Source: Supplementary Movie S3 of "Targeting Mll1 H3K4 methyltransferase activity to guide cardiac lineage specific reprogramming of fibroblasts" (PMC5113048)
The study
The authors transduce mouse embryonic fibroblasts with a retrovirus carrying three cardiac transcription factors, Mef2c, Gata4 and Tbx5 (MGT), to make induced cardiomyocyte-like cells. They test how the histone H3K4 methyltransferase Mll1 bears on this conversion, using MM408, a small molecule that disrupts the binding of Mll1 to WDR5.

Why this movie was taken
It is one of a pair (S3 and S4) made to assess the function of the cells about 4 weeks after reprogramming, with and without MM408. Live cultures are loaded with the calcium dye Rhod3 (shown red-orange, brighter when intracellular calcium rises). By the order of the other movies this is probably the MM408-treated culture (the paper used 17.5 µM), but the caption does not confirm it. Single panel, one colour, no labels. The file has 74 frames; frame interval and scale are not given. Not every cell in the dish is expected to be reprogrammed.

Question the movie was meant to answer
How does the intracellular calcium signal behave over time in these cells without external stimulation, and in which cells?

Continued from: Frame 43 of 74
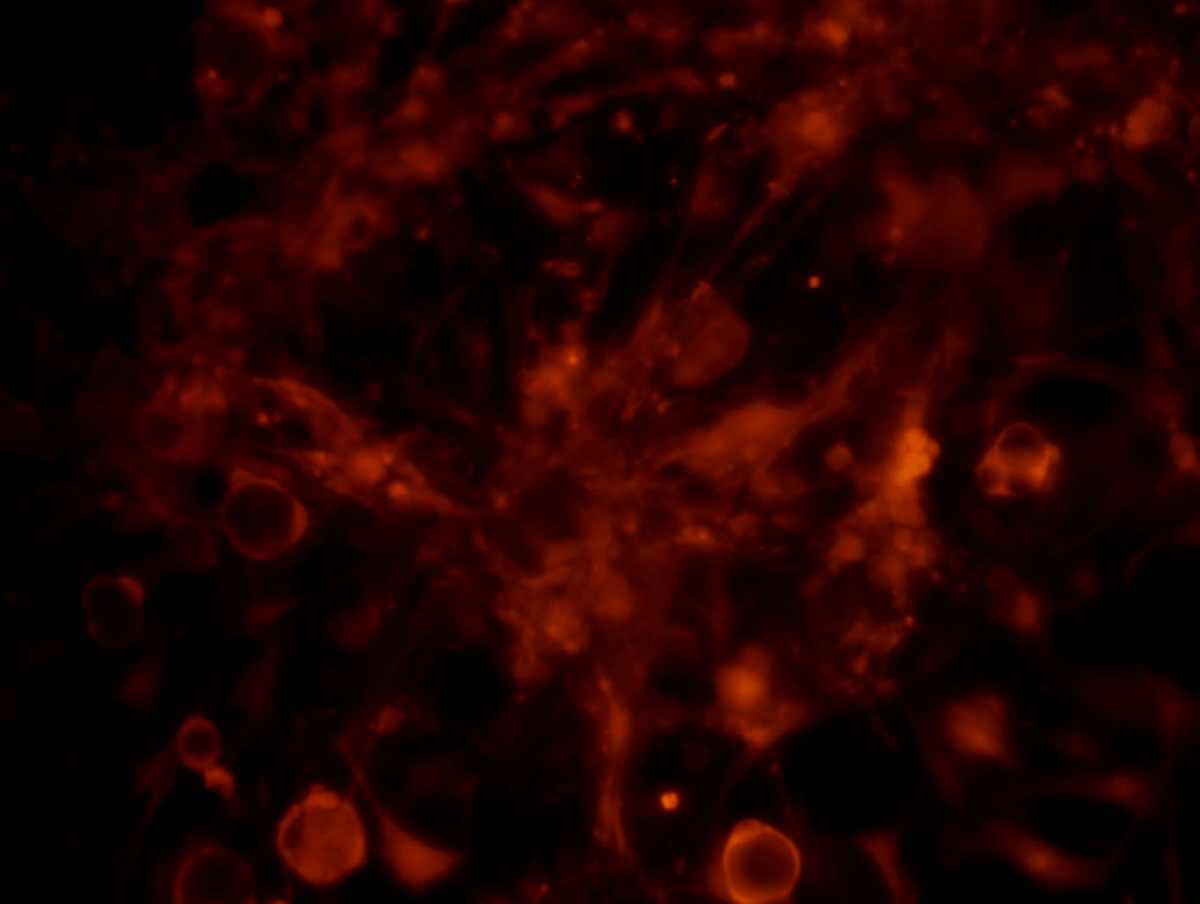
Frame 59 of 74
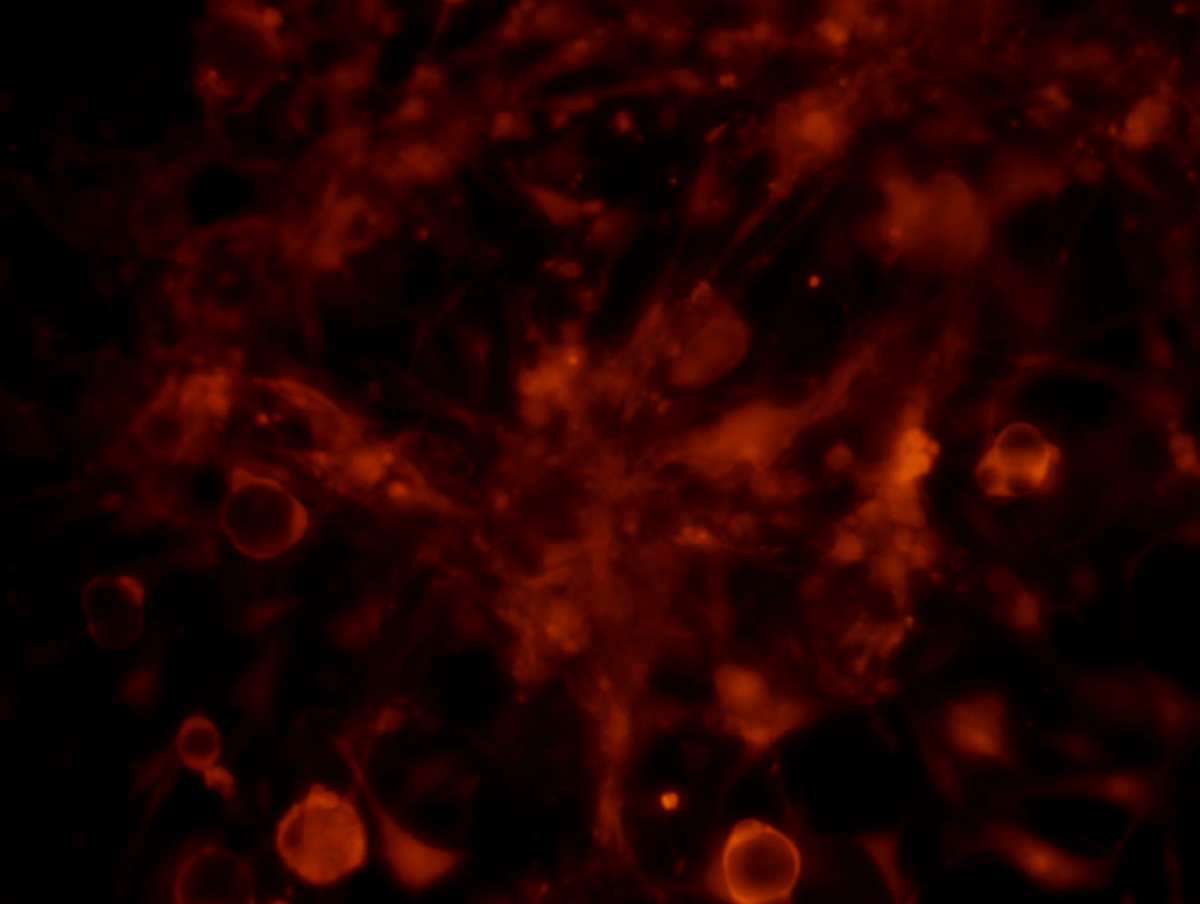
The active cells keep refilling and releasing calcium without stimulation, and the elongated cell shows no clear loss of Rhod3 amplitude, so neither stores nor clearance appear to be failing. It fires at frames 46, 49, 54 and 58, an irregular three to five frames apart. The rise at 46 stays near its inner end and the outer process lights up separately at frame 48, before the body at 49. That separation favours two overlapping cells, or independent release sites, over one wave travelling the whole length.

The compact structure lights up from its shoulder to its round core and dome over frames 55 to 57, then fades. The elongated body peaks one frame later, but the dome's previous rise, at frame 50, came just after an elongated peak instead. The order is not kept from cycle to cycle, so their rhythms are probably independent. The smooth cell above the vertical process is dark while the elongated body eases, whereas at frame 43 it was lit at a similar stage, so this pair drifts in phase too.

In the left cluster a spindle fires at frame 58, and the cell body beside it, quiet until now, lights up strongly at frame 59. This resembles calcium passing through one cell or between touching neighbours. Another cell in that cluster cycles steadily, at frames 48, 54 and 59. The broad cell at the upper right does not oscillate: its signal climbs smoothly, like that of the round bodies. Widespread, out-of-step oscillations suggest several local pacemakers, possibly in partly converted cells, but do not prove cardiac identity.

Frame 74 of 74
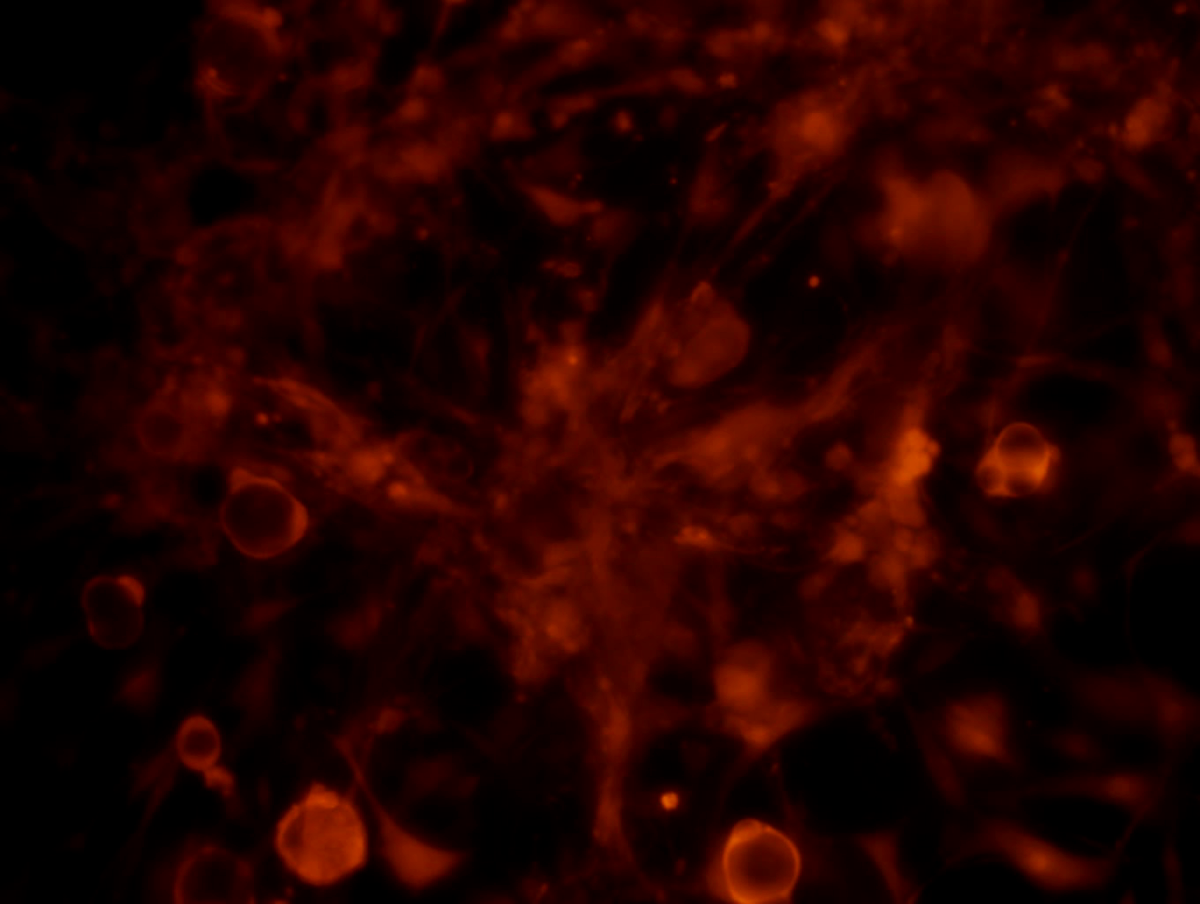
The active cells are still releasing and reclaiming calcium without stimulation as the movie ends. The elongated body peaks at frames 65 and 70, loses about half of its extra Rhod3 signal within one frame and nearly all of it within two. It stays low to frame 73, and its inner end and outer process are just beginning to rise now. The gaps between its body peaks are longer and less even than before, at about seven and five frames, although a smaller rise near the inner end at frame 60 fills the first.

The compact structure's round core flashed at frame 67, two frames after the elongated cell peaked, and its dome is refilling now as the elongated cell begins to rise. It does not consistently lead, so independent rhythms explain the pair better than delayed coupling.

In the left cluster, the cell body that flared at frame 59 cleared its calcium within a few frames and did not fire strongly again, while the cell next to it kept cycling, at frames 66 and 70. The spindle nearer the centre had one slow transient from about frame 66 to 70. The brightest neighbour shows no transients and continues its gradual fade. The round bodies and the broad upper-right cell hold their high signal or creep up further.

Overall, many cells oscillate persistently but out of step, without a culture-wide beat. Partial cardiac conversion is plausible; convincing contraction was not visible, and calcium alone cannot establish identity or an MM408 effect.

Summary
Many cells raise and clear cytosolic calcium repeatedly without stimulation. Stores probably release calcium, then SERCA and membrane extrusion lower it; the movie does not identify the channels or pumps. From frame 2, neighbouring cells change in opposite directions, and the triangular cell completes a rise and fall by frame 3. The elongated cell and the smooth cell then fire about every four to five frames to the end, the elongated one unevenly (three to seven frames). The compact structure's dome fires about every seven frames, with occasional strong flashes of its core (6, 41, 57, 67), and the triangular cell about every twelve. Amplitudes do not run down. No culture-wide beat or contraction is visible: in no frame are more than about a quarter of the active sites high together, and cell texture stays in place.

Beneath this, some cells change slowly. The brightest neighbour dims by about a sixth and small bright spots lose roughly 40% of their peak without blurring, which points to bleaching rather than focus drift. Over the same frames the large lower-left round body and the broad upper-right cell more than double in signal.

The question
Without external stimulation, calcium oscillates or spikes repeatedly in a large subset: the elongated, smooth, compact and triangular cells, a cell in the left cluster (every five or six frames), and others toward the upper left and upper edge. The brightest neighbour, the round bodies and the broad upper-right cell show no cycles. Each active cell keeps its own timing, and signals at different sites are on average uncorrelated. The movie cannot say which cells are cardiac, because it has no lineage or sarcomere marker and non-muscle mesenchymal cells can also oscillate (PMC4203723). In another reprogramming study, an L-type channel blocker slowed spontaneous transients in induced cardiomyocytes (PMC4579788), a test missing here. No rate in seconds can be given. The paired movie S4 shows far fewer fluctuating cells, about 1.5% of the field against 11% here by the same measure. That fits a difference between treatments, but each movie is one field, S4 is dimmer overall, and which one received MM408 is unconfirmed.

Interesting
1. The round bodies and broad upper-right cell brighten smoothly while bright spots bleach. Calcium overload in dying or vacuolated cells could explain this, as could continuing dye uptake or de-esterification. I am confident of the rise, but not of its cause. A viability dye and a calcium-insensitive reference dye would separate these.

2. Neighbours fire without a fixed order. The compact structure precedes the elongated cell by one frame at 41 and 57, coincides with it at 6 and follows it at 50 and 67, no more related than chance. Weak or absent gap-junction coupling would explain this, as in an immature, patchy conversion. Confidence is moderate, because sampling is coarse. Faster imaging, dye transfer and connexin-43 staining would test it.

3. The elongated cell often fills from its inner end to its body (frames 5–6, 31–32, 41–42), but its outer process sometimes follows (3, 7, 18) and sometimes precedes the body (12, 27, 48). Two overlapping cells, or several release sites in one cell, fit better than a single outward wave. Confidence is moderate. A membrane marker with fast confocal line scans, plus L-type channel, ryanodine-receptor and IP3-receptor blockers, would help.

